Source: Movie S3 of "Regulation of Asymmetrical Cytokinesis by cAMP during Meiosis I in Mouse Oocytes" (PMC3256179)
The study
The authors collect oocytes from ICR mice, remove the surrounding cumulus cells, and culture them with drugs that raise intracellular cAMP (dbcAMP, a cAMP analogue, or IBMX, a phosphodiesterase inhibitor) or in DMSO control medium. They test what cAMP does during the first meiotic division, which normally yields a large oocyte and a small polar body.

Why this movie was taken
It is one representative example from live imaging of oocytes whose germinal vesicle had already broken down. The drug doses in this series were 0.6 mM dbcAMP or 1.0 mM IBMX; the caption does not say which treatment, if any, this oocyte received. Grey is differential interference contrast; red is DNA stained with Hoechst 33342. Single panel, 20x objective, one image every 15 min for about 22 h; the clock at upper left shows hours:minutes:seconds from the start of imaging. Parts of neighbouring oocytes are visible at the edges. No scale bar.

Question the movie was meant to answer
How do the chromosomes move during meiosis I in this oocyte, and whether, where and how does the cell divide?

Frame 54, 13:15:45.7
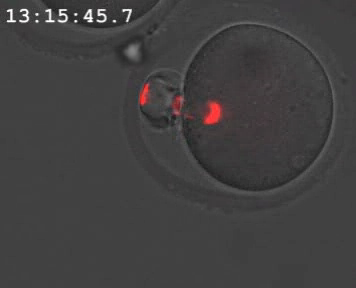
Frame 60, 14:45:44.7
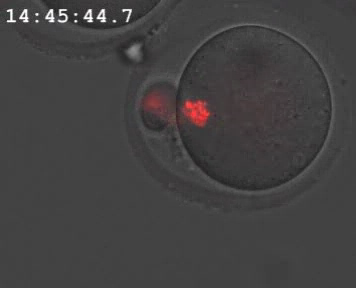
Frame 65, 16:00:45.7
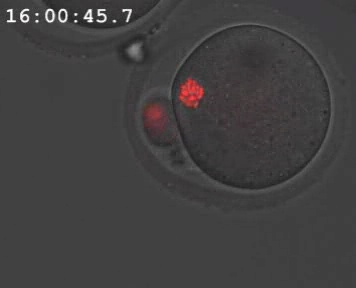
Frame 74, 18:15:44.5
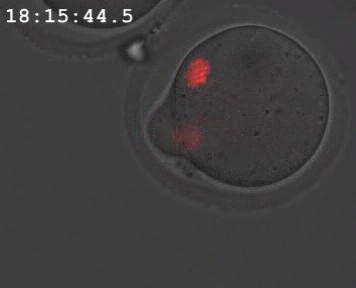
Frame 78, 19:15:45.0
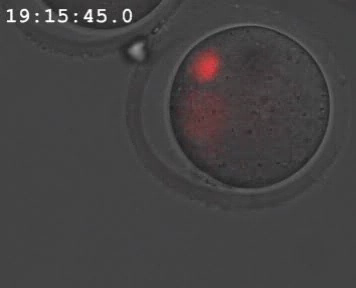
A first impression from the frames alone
Polar body chromatin moves to the oocyte side before the cell outlines merge. The polar body DNA sharpens from 16:15, splits into lobes and shifts toward the oocyte. At 18:00, while the body still has its own outline, the main mass already overlaps the oocyte's edge. Chromatin crossing first would imply an open bridge before the visible merge and would favour incomplete abscission over late re-fusion. Overlap in projection, with the body partly above or below the oocyte, is the main alternative.

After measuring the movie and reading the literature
Polar body DNA drifts oocyte-ward before body merges
In one mouse oocyte (1 of 1 in this movie), polar body DNA moves to the side next to the oocyte in the 45 minutes before the body sinks back in, but its small overlap with the oocyte's edge is no more than blur can give, so a crossing before merging is not shown.

First, what cannot be tested: whether a bridge was open, and whether DNA crossed it. That needs optical sections with membrane and midbody markers at 1-2 min intervals. This is a widefield movie at 15 min, and one cell.

The oocyte extrudes a small polar body at about 12:45-13:00; by 18:15 the body has sunk back in. The DNA shift before that is real. Polar body DNA sharpens at 16:15, becomes lobed, and in the last 45 min moves to the oocyte-facing side, leaving three small spots behind. Against the traced oocyte edge, the DNA peak goes from 20 px outside at 17:15 to 6 px outside at 18:00, with drift under 1 px.

The crossing is not shown. At 18:00, 10-15% of the red lies past the edge, and 3% more than 5 px past it. Sliding the 16:15 DNA profile, then entirely inside the body, inward by the same distance would put about 18% past the edge. Colour is stored at half horizontal resolution, and the body's DNA dims and defocuses in these frames while the oocyte's chromosomes stay sharp. Two measurements point the other way: the half-maximum reaches just past the edge, and the edge weakens somewhat at the DNA rows, though it remains traceable.

The shift is not specific to regression. In the normal division (S1) polar body DNA also approaches the oocyte and no merge follows. Of two other regressing oocytes, S5's main DNA stays mid-body until the outlines merge; S4's DNA does sit over the furrow for about an hour beforehand, in projection.

The stronger evidence for incomplete division is earlier: DNA in the neck from 12:45 to about 14:15 with a thin strand at 13:15. DNA lay between the dividing cells in 3 of 3 regressing movies. That is the authors' own point: Figure 3C marks the laggard, and 20 of 24 regressions had one. But laggards often do not cause failure: only 9/19 and 9/17 treated oocytes with them regressed. I put incomplete abscission at about 65%, as inference.

What is left as new is small: an undescribed DNA shift in one cell, in the interval Figure 3C skips. Figure S2C shows DNA spanning the base of a still-outlined body in another oocyte. The shift does not separate incomplete abscission from late re-fusion. Seven searches found no paper on the order of events, which is weak evidence because the search covers titles and abstracts only.

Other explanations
1. DNA truly passing an open bridge before the outlines merge: about 15-20%. For: approach over f71-73; S4 DNA sits across the furrow for about 1 h before merging (fraction within 8 px of a hand-placed line 0.15 at f40, 0.37-0.40 at f47-50; merge at f51); Figure S2C 14:15 shows DNA spanning the base of a still-outlined body. Against: blur can account for the f73 signal; S5's main mass did not do it; S4 and S2C are also projections.
2. Late re-fusion after complete abscission: about 30%. For: separate outlines for about 5 h and clearing of the neck. Against: earlier neck DNA. The late shift itself is neutral between this and (a).
3. Whole-body rolling: about 50%, not exclusive. For: body and oocyte set had been changing relative position since about 15:30; at f72-73 spots moved left while the main mass moved right and out of focus. Not tested directly.
4. Stage drift or general focus change: excluded as sole cause up to f73 (drift <1 px, oocyte set sharp). From f74 general blur limits reading.
5. Ordinary DNA wandering in a polar body: S1 DNA went from (243,56) at f57 to (233,71) at f60, toward the oocyte, with no merge.

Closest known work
Nearest, opened: PMC3256179, the source itself. Same: same cell, same regression, same proposed lagging-chromatin mechanism. Left as new: only the undescribed late shift of polar body DNA to the oocyte side, in 1 cell. PMC10654508 (opened in passages): mouse oocyte midbody; membrane surrounds the midbody remnant about 2 h after anaphase onset, suggesting abscission by then; no returning polar body in the passages read. PMC3878103 (opened in passages): MKlp2 inhibitor blocks polar body extrusion; no re-entry found. PMC4074394 (opened, no match for retraction, fusion or regression terms). PMC5430445 (abstract seen only): uncoordinated segregation and cytokinesis in XY mouse oocytes in meiosis II. No paper on the order of DNA and membrane events surfaced in seven searches.

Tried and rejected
Whole-oocyte circle fits: median residual up to 6 px, so not used for overlap (at f73 that fit gave 13% past the edge, in line with the other estimates); replaced by local edge tracing. A mirror test of the f73 profile (46% beyond the mirrored distance on the far side, 15% past the edge) is confounded by the spots left behind. Automatic edge distance in S1 was unreliable, so only DNA centroids were used. The S4 furrow line was placed by hand, so its fractions are approximate.

